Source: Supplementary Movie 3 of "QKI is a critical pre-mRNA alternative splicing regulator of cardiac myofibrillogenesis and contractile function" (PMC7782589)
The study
The authors use CRISPR/Cas9 to disrupt exon 3 of QKI in human embryonic stem cells, differentiate mutant and control cells into cardiomyocytes in culture, and test what QKI does in cardiomyocyte differentiation and function. They also study Qki-mutant mouse embryos.

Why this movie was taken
It is part of a set comparing monolayer cardiomyocyte sheets from control H1 cells and two QKI-mutant clones made from H1 (H1-7 and H1-8) at Day-15 and Day-30 of differentiation. By its label, this one is clone H1-8 at Day-15. The file is listed out of number order, after Movie 4 (control H1, Day-30), so a swap of these two cannot be ruled out. It is a single greyscale view, apparently transmitted light, with no fluorescent marker described and black bands above and below. No drug treatment is mentioned for this movie. Frame interval, playback speed and scale are not given. The paper does not identify the dark curved object or the darker patches.

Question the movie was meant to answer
Does the cell sheet move on its own, and if so, how strongly and with what coordination across the field?

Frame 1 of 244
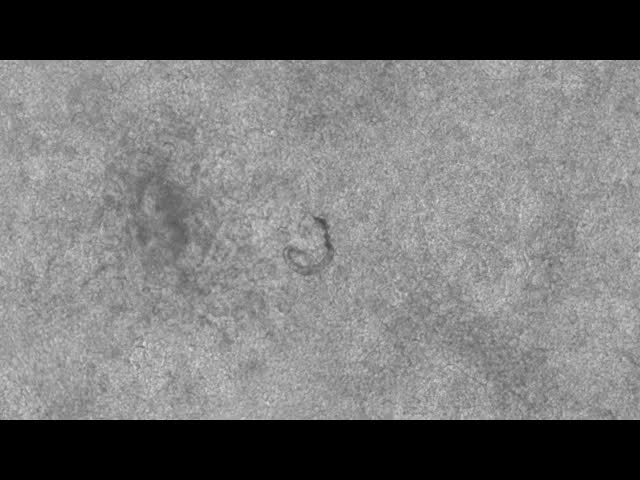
This is a dense sheet of cardiomyocytes made from human embryonic stem cells, by its label QKI-mutant clone H1-8 at Day-15, although a file swap with control H1 cells at Day-30 remains possible. In cultures like this, young cardiomyocytes usually pace themselves: membrane depolarisation opens calcium channels, calcium release from the sarcoplasmic reticulum adds to the rise, and calcium binding to troponin lets myosin pull on actin within sarcomeres. Gap junctions pass the excitation from cell to cell, while adherens junctions and desmosomes transmit the force, so a healthy sheet tugs as one. QKI binds RNA and regulates splicing, so its loss could probably alter transcripts needed to build or control this machinery. The movie tests the outcome, since contraction needs excitation, calcium handling, sarcomeres and coupling all to work.

At this moment the cells form a continuous, finely granular layer with no obvious bare gaps, so the tissue appears confluent enough for force to spread. Darker, diffuse patches probably mark thicker or piled-up cells, and the curved object is unidentified, perhaps debris or a fibre, but could serve as a displacement marker if attached. Individual borders and sarcomeres are not resolved. One still cannot distinguish a resting sheet from a contracting or non-beating one.

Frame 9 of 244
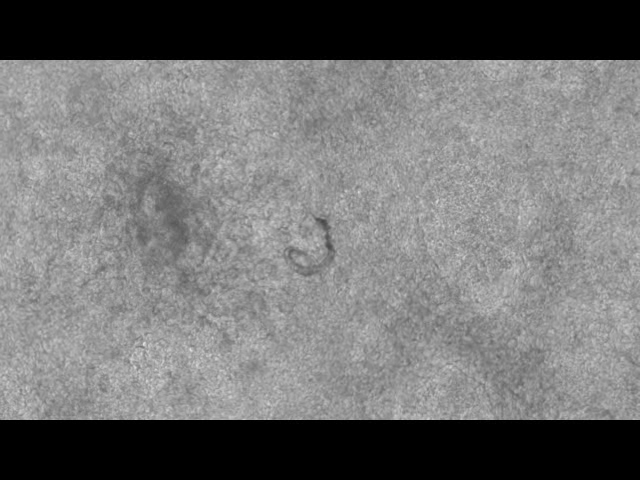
The sheet contracts: this is the first beat. Cells at the far side of the dense patch and beside the broad darker band shift first, both toward the near border of the field. Over the next few frames the strip between the dense patch and the paler area is pulled the same way, and the sheet beyond the paler area is drawn inward. The largest shift is well under 1% of the field's width, so it is easily missed by eye, but whole groups of neighbours move in a shared direction, which image noise would not do.

Shortening with this directed onset implies that some cells have depolarised, raised cytosolic calcium and engaged myosin, so contractile sarcomeres exist here. The early movement may be partly passive, with cells dragged by a stronger contraction outside the field. The dense patch stays put while its neighbours move, so it neither pulls visibly nor yields. The curved object is carried with the cells around it, so it is attached to them.

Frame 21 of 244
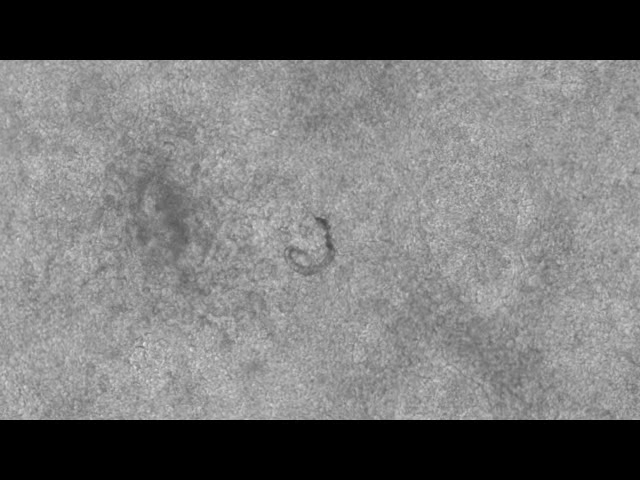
The contraction is held rather than released, but different parts of the sheet behave differently. The strip between the dense patch and the paler area springs most of the way back within a few frames, a brief twitch, while the cells beyond the paler area stay drawn in. The curved object, first carried toward the dark-band side of the field, now turns and is pulled toward the paler area. The ridge beside the dark band is pulled further from its starting place as well.

The sustained shortening gathers along the dark band and the margins of the paler area, where local area falls by about 3-5%, while the cells around the dense patch and curved object are slightly stretched. Those stretched cells are therefore probably loaded by stronger neighbours rather than contracting themselves. A long hold suggests that calcium stays raised, or is cleared slowly, in the cells that keep pulling; the early twitch of the strip could instead be a passive pull released when its source relaxed. No calcium signal is recorded, so this is a guess.

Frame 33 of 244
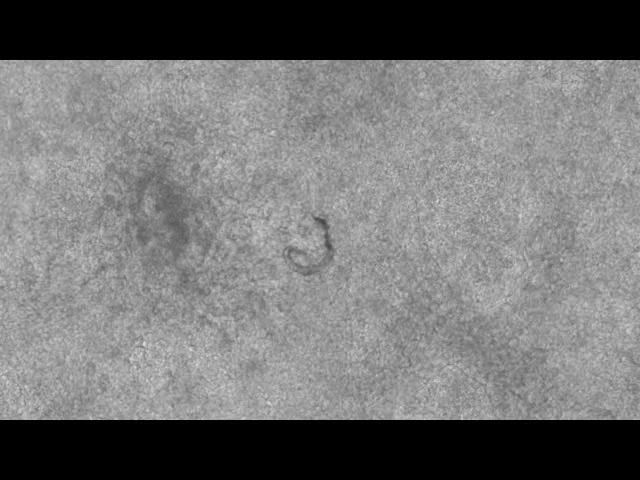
The sheet relaxes. From about frame 23 the cells beyond the paler area and around the dark band recoil, with the dark band among the last to return, and by about frame 30 the sheet is back at rest. The curved object and the ridge end where they started, so the beat has left no lasting shift.

This is the release half of a heartbeat: in cardiomyocytes the sarcoplasmic reticulum and sodium-calcium exchanger clear cytosolic calcium, tropomyosin again blocks actin, and stretched elastic elements restore length. The complete return also says that the cells pull and release while their attachments hold. Contraction lasted a little over twenty frames, and the onset was quicker than the recoil, as expected if activation is fast and calcium removal is slower. The dense patch again stays in place throughout.

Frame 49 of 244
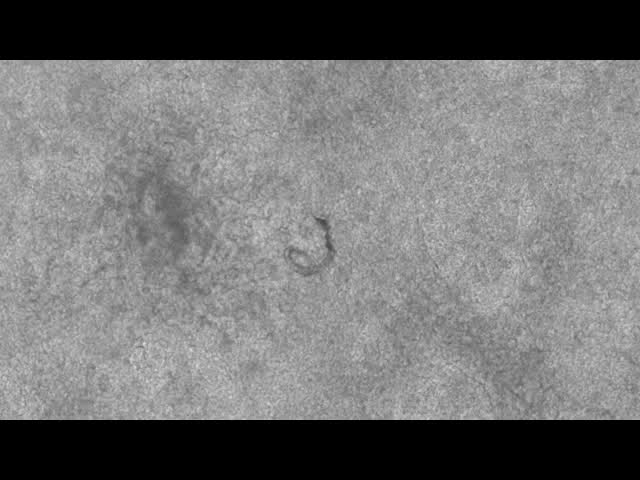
After a short rest the sheet beats again. The cells lie still until about frame 41; then those at the far side of the dense patch and beside the dark band move first, followed over the next few frames by the strip between the dense patch and the paler area and by the cells beyond the paler area. The order and directions are those of the first beat, which began about forty frames earlier.

Repeating the same sequence suggests that excitation reaches this field by a similar route each time, or that the same regions always respond soonest. In sheets made from human induced pluripotent cells, excitation can sweep one way while contraction starts at several sites (PMC7511828), so the mechanical order need not map the electrical path. The movement remains small, and the dense patch does not take part. Pacing, calcium release and sarcomere shortening are therefore all working to some degree, and the weakness must lie in how much force or how many contracting cells there are.

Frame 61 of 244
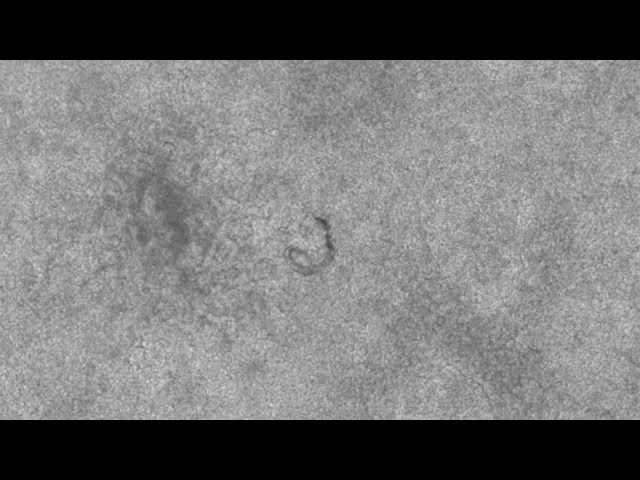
The second contraction is held, with the same redistribution as the first. The strip between the dense patch and the paler area falls back from its early twitch, the cells beyond the paler area stay drawn in, and the curved object swings from its first direction round toward the paler area. By the end the ridge beside the dark band reaches its greatest offset.

Opposite sides therefore converge on the zone along the dark band and the paler area, which identifies that zone as the main site of sustained shortening, with the cells around the curved object being drawn toward it. The early and late pulls differ in direction, so the field is not contracting as one uniform unit. Neighbours with unequal strength, different contraction duration or delayed activation would each produce this tug of war; voltage or calcium imaging would separate them.

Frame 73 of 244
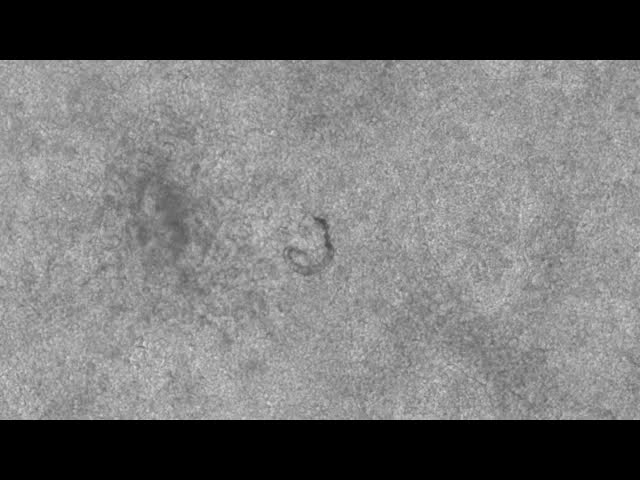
The sheet relaxes from its second beat. The recoil runs from about frame 63 to frame 71, and the ridge, the dark band, the paler area and the curved object all return to their resting places, within the measuring noise.

The recoil comes about thirty-eight frames after the first one, so the rhythm looks regular across the two beats seen so far. The cells store elastic energy in their own titin, their junctions and the matrix while contracted, and its release probably helps the return once myosin lets go. Because the sheet resets fully, weak movement here is not due to cells locked in a sustained contraction; they do let go, but little shortening is achieved in each cycle. The dense patch has still not moved with either beat.

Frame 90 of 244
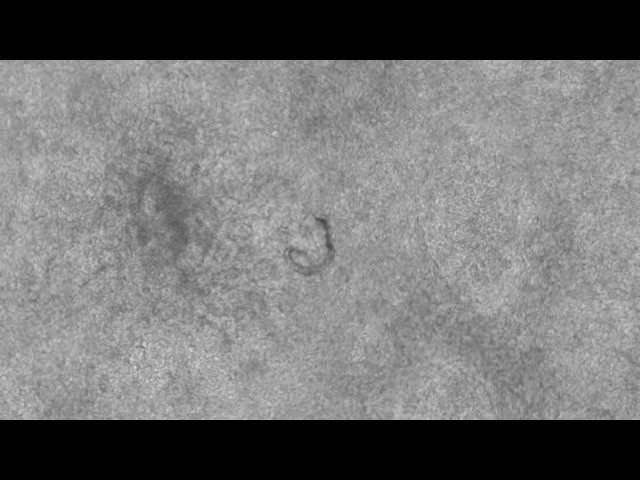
The sheet rests until about frame 79 and then makes its third beat. The cells at the far side of the dense patch and beside the dark band lead again, the strip between the dense patch and the paler area follows, and movement peaks at about frames 85-87. By the last frame the strip is returning while the cells beyond the paler area remain drawn in, so the loss of detail around the ridge coincides with cells that really are displaced.

The beat begins about thirty-eight frames after the second and has much the same strength. A regular, repeated discharge like this usually reflects spontaneous pacemaking, in which the membrane drifts to threshold through pacemaker current and calcium cycling. The lead of some regions over others is only a few frames, short compared with the cycle, so the regions share one rhythm even though they do not move together.

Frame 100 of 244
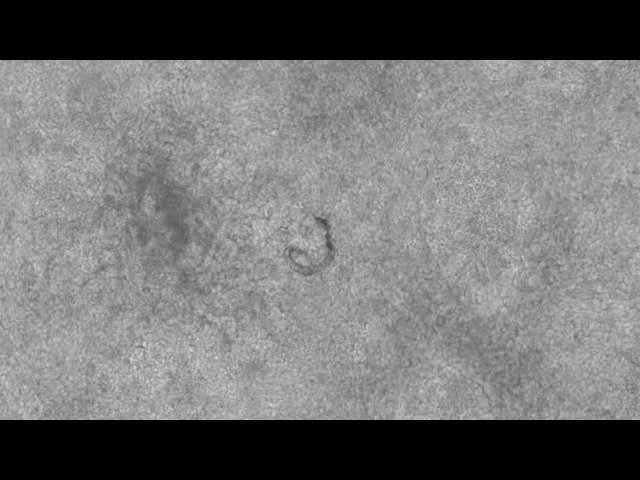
The third contraction is held through this interval. The strip between the dense patch and the paler area has mostly fallen back, but the cells beyond the paler area remain drawn in and the curved object reaches its furthest point toward the paler area by about frame 100. The ridge beside the dark band is pulled to its late maximum at the same time.

Total movement therefore rises a second time within a single beat. This second rise is not a new excitation, since the sheet never returned to rest; it is the late convergence on the zone around the dark band and paler area, after the early pull in another direction fades. Cells there probably stay activated longer or shorten more slowly than their neighbours. Unequal twitch durations would waste force, because late-contracting cells stretch neighbours that have already relaxed.

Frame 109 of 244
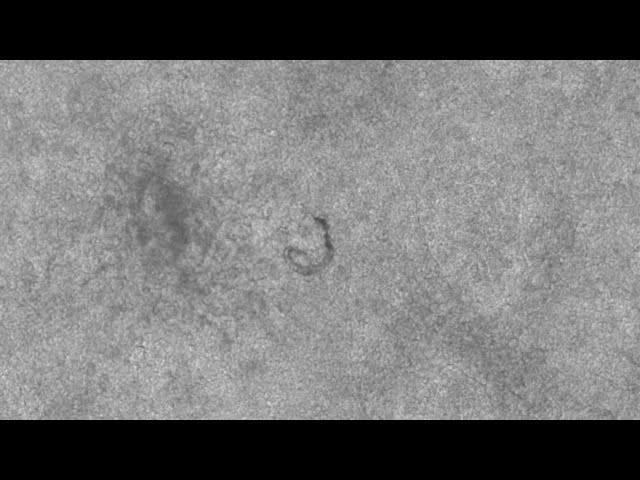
The sheet relaxes from its third beat. The recoil runs through the interval, and by frame 109 the ridge, the dark band, the paler area and the curved object are all back at rest. The curved object's offset was therefore the beat itself, since it is carried out and returned together with the cells around it, and it is not a loose object drifting in the medium.

The recoil again comes about forty frames after the previous one. The dense patch holds still through release as it did through contraction. Piled-up or non-muscle cells, firm attachment to the dish, or debris lying on the sheet could all explain this; the movie cannot tell which. A passive, fixed region such as this would resist the surrounding myocytes and further reduce the movement they can make.

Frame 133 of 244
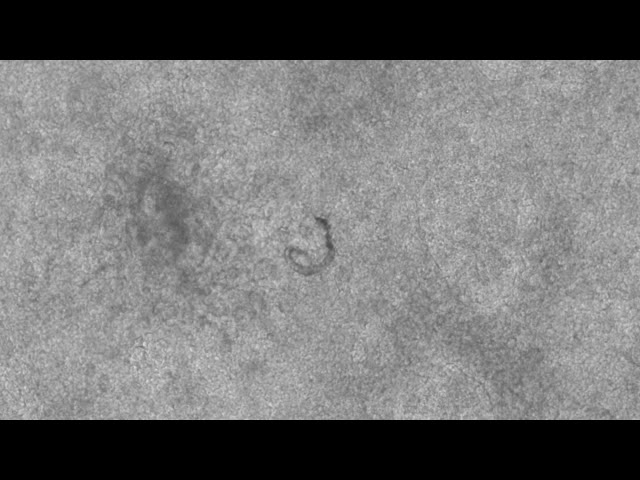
The sheet rests for about ten frames and then makes its fourth beat. It begins at about frame 120 at the far side of the dense patch and beside the dark band, peaks at about frame 124 in the strip between the dense patch and the paler area, and is held at the end with the curved object drawn toward the paler area. The beat starts about thirty-nine frames after the third, so the rhythm is steady, and rest takes up only about a quarter of the cycle.

Weak movement does bear on which file this is. The paper's control H1 sheet at Day-30 moves several times further and almost in unison, so this movie fits the mutant label rather than a swap. In QKI-null stem-cell cultures an early cardiac reporter and mitochondrial respiration are reduced (PMC9122611), so too few mature myocytes or a poor energy supply could weaken the pull as well as faulty sarcomeres.

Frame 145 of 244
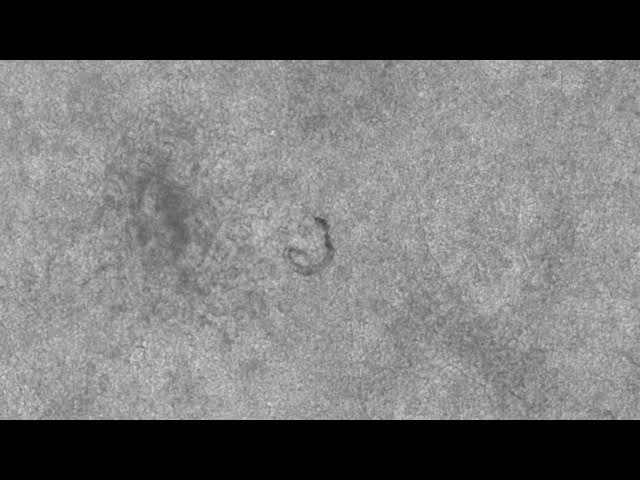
The sheet holds its fourth contraction until about frame 139 and then relaxes. By the last frame the cells beyond the paler area are almost back at rest while the dark band and the ridge are still displaced, so the main contracting zone lets go last.

That order fits earlier signs that the cells around the dark band pull longest. A slower fall in calcium, a longer action potential or stiffer, slower sarcomeres there would each delay relaxation, and nothing in this movie separates them. Release at slightly different times in neighbouring regions is one way in which a sheet can share a rhythm without moving as a unit. It is poorly described as lost coupling, because no region skips the beat or runs at its own rate.

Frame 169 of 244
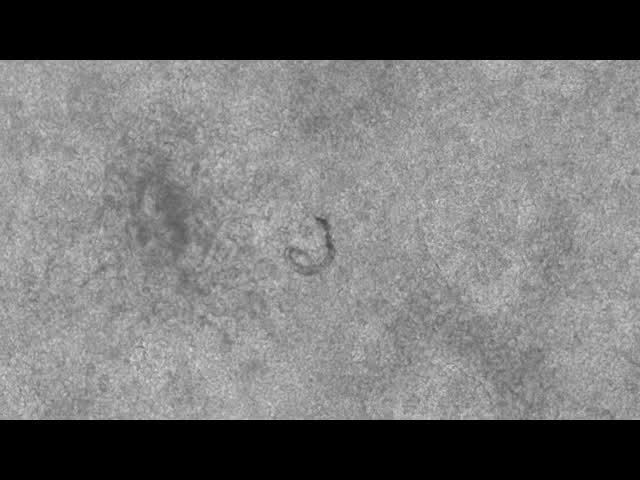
The last of the recoil ends, the sheet rests until about frame 158, and a fifth beat follows. Movement again begins at the far side of the dense patch and beside the dark band, peaks at about frame 163, and is held by frame 169 with the cells beyond the paler area drawn inward. The strip between the dense patch and the paler area has by then fallen back from its early twitch.

The beat starts thirty-nine frames after the fourth. Strength is unchanged from beat to beat, so there is no sign of the fatigue or alternation that failing calcium reuptake might cause over a few cycles. What is reduced is the size of each contraction, which points toward limited force, few contracting cells or strong passive resistance, rather than unreliable triggering.

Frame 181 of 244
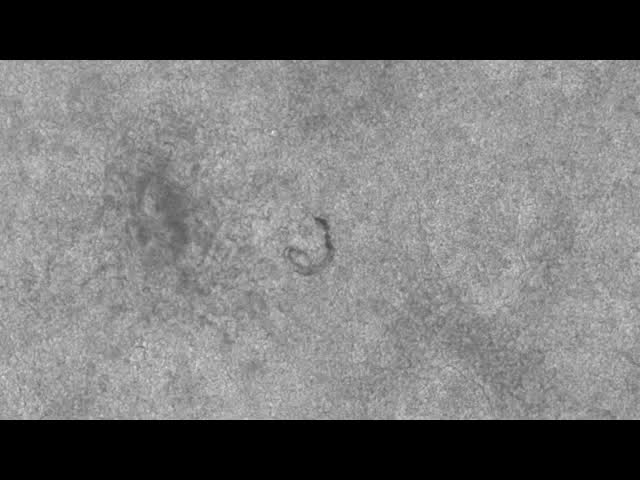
The fifth contraction is held, deepens slightly as the cells around the dark band and paler area converge, and then starts to release. At the last frame the sheet is only partly relaxed: the dark band and ridge remain well displaced, and the cells beyond the paler area are about halfway home. The curved object has also come back by more than half from its furthest point toward the paler area.

The curved object's shift is therefore a recoil shared with the surrounding cells. The late deepening appears in every beat followed so far, so it is part of how this sheet contracts, and probably reflects a fixed mosaic of stronger and weaker, or faster and slower, cells. Differentiated cultures often contain such a mixture, including non-muscle cells, so the pattern alone cannot be blamed on QKI loss.

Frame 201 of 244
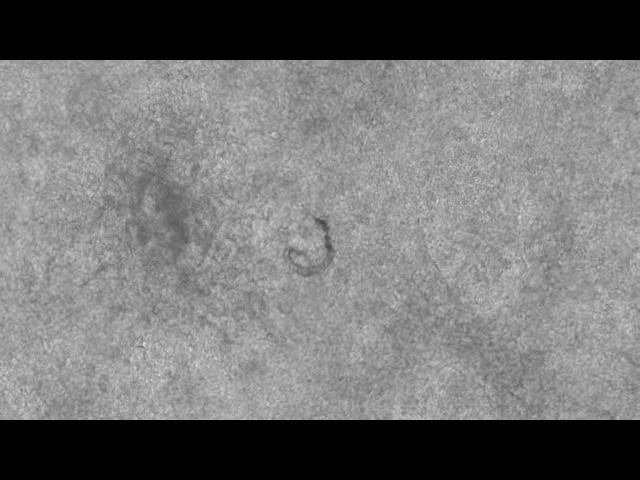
The sheet completes its relaxation by about frame 188, rests for less than ten frames and launches its sixth beat. By frame 199 the cells at the far side of the dense patch and beside the dark band are near their greatest shift while the strip between the dense patch and the paler area has barely moved; two frames later the strip has nearly caught up.

This shows the delay directly: regions of the same sheet contract one after another within each beat. A conducted wave of excitation through gap junctions would do this, and slow conduction would stretch the delay; so would a uniform trigger acting on cells with different activation times, or a mechanical drag spreading from the early movers. The interval since the fifth beat is again about thirty-nine frames. Without the frame interval, neither a rate nor a conduction speed can be given.

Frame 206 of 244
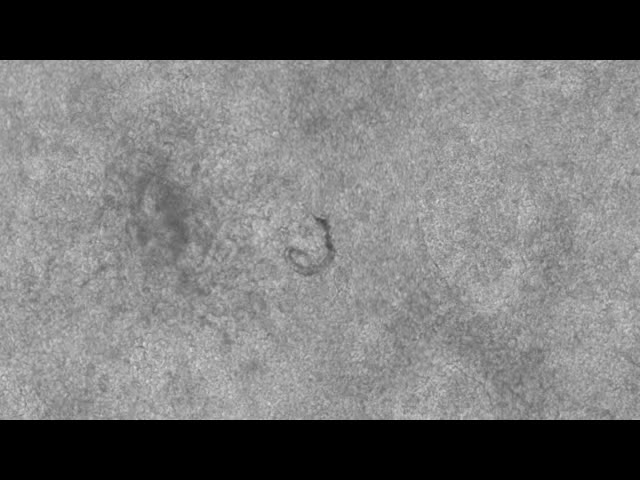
The sheet passes from the early to the late phase of its sixth contraction in these few frames. The strip between the dense patch and the paler area is already springing back, losing about half of its shift, while the cells beyond the paler area stay drawn in. The curved object changes course accordingly: its pull toward the dark-band side of the field weakens as a pull toward the paler area grows.

One part of the tissue is thus releasing while another is still contracting, which is what poor coordination means in this sheet: one shared beat, but unequal timing within it. In the strip, a brief local twitch or the loss of an outside pull would look the same. The cells near the curved object are probably passengers, because their direction follows whichever neighbour is pulling harder.

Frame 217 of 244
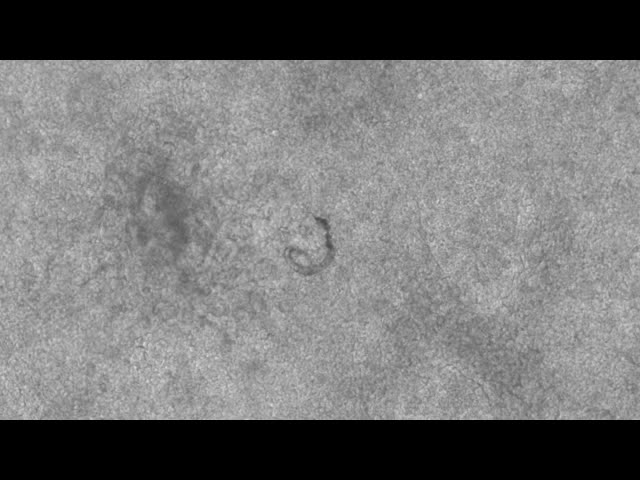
The sixth contraction is held through this interval. The cells on opposite sides of the dark band and paler area draw together once more, carrying the ridge to its late maximum and the curved object to its furthest point toward the paler area, and release is only just about to begin.

This repeated convergence, with myocyte-like timing, shows that the contracting part of the sheet contains working cardiomyocytes even though no marker is used. It does not show that every cell is one: the cells around the dense patch and curved object move little or are slightly stretched, as passive fibroblast-like cells would be. Because active myocytes must drag these neighbours, small movement may underestimate the force that each myocyte makes.

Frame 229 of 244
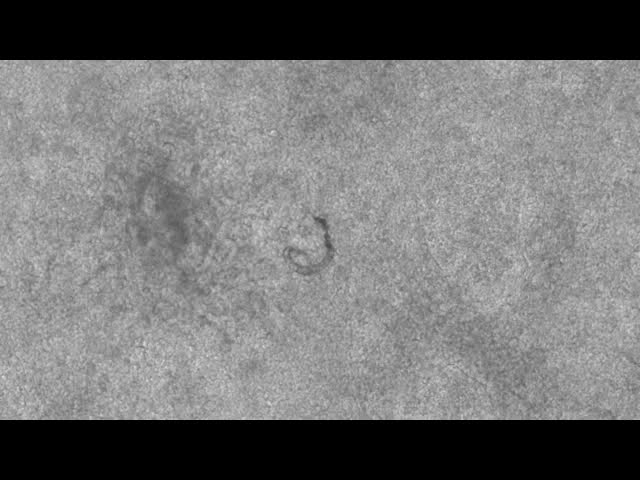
The sheet relaxes from its sixth beat. Displacement falls steeply at first and then more slowly, and by frame 229 the ridge, dark band, paler area and curved object have all returned to rest.

Six full cycles of shortening and release show that the contracting cells are alive and can both raise and clear calcium, if the usual coupling applies. Each cycle returns to the same resting position, so there is no creep, peeling or growing contracture. The slow tail of relaxation could come from slow calcium removal, from viscous resistance of the layer, or from regions releasing at different times, which was visible in earlier beats. Sarcomere staining and calcium imaging would be needed to say whether each cell is weak or too few cells pull.

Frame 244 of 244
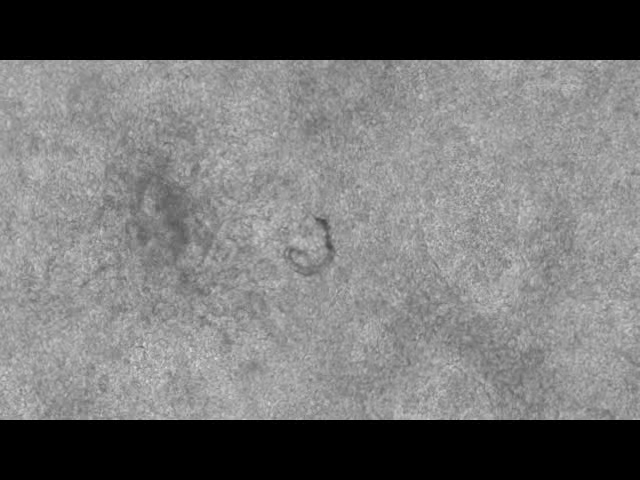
After a brief rest the sheet starts a seventh beat at about frame 235, again led by the cells at the far side of the dense patch and beside the dark band, and the movie ends with this contraction still held.

For the question the movie was meant to answer, the sheet does move on its own: it beats regularly, about every thirty-nine frames, and every moving region keeps that rhythm. The movement is weak, with local shifts below 1% of the field's width, and its regions start at different moments, pull in different directions and relax at different times, while the dense patch stays still. Control H1 sheets in the companion movies move many times further and nearly as one, and the H1-7 mutant sheet is weak like this one. In other work, QKI-deficient stem-cell cardiomyocytes missplice sarcomere genes such as *ACTN2*, *NEBL* and *TTN* (reviewed in PMC10202634), so weak force from poorly built sarcomeres is a plausible cause, though poor differentiation is not excluded here.

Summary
In a working cardiomyocyte sheet, pacemaking depolarises the cells, calcium lets myosin pull on actin, gap junctions spread the excitation and adhesion junctions transmit the force. This sheet, by its label QKI-mutant clone H1-8 at Day-15, does beat. Seven contractions begin during the movie, at about frames 3, 44, 82, 121, 160, 199 and 238, spaced 38-41 frames apart and of nearly equal size; the last is still held at the end.

Each beat follows the same course. Cells at the far side of the dense patch and beside the broad darker band move first. The strip between the dense patch and the paler area follows a few frames later with a brief twitch, while cells beyond the paler area are drawn in and stay so for about half the cycle. The tissue then converges on the dark band and paler area, where local area falls by about 3-5%, and the cells around the dense patch are slightly stretched. The sheet relaxes, rests for roughly a quarter of the cycle and returns to the same position. The curved object is carried out and back with every beat, so it is attached. The dense patch stays still.

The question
Answered, except for absolute rate and force. The sheet moves on its own, weakly: the largest local shifts are about 0.6% of the field's width, and much of the field moves far less. Control H1 sheets in the companion movies move roughly eight times further at Day-30 and more still at Day-15, by the typical shift across each field, with nearly simultaneous motion at Day-30; H1-7 at Day-15 is about as weak as this sheet. Magnification may differ between files, so these ratios are approximate. Coordination is partial: all moving regions share one rhythm, but they start several frames apart, pull in different directions and release at different times. A swap with Movie 4 is unlikely, because that sheet moves strongly and together, as its control label says. The frame interval is unknown, so beats cannot be given per minute. The movie shows weak, uneven contraction; it does not show its molecular cause.

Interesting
1. The rhythm is regular although the pull is weak. Pacemaking and repeated triggering therefore work, and the fault more probably lies in force production or in how many cells contract. QKI loss missplices sarcomere genes such as *ACTN2*, *NEBL* and *TTN* in stem-cell cardiomyocytes (reviewed in PMC10202634), and lowers an early cardiac reporter and mitochondrial respiration in another knockout (PMC9122611). Confidence is moderate. Troponin T and alpha-actinin staining with traction force and calcium imaging of the same field would separate weak cells from too few cells.

2. Regions contract in sequence and partly against each other. Slow conduction, different contraction times or passive drag could each cause this; in induced pluripotent cell sheets, excitation can sweep one way while contraction starts at several sites (PMC7511828). I am confident of the delays, not of the cause. Voltage imaging with motion tracking, during pacing from one side, would show whether the electrical wave is late too.

3. The dense patch does not move while tissue on both sides does. It may be non-muscle or firmly attached piled-up cells, or debris, acting as an anchor that resists the myocytes. Confidence in its identity is low. Nuclear, vimentin and troponin labels would identify it, and cutting around it would test whether it restrains the sheet.

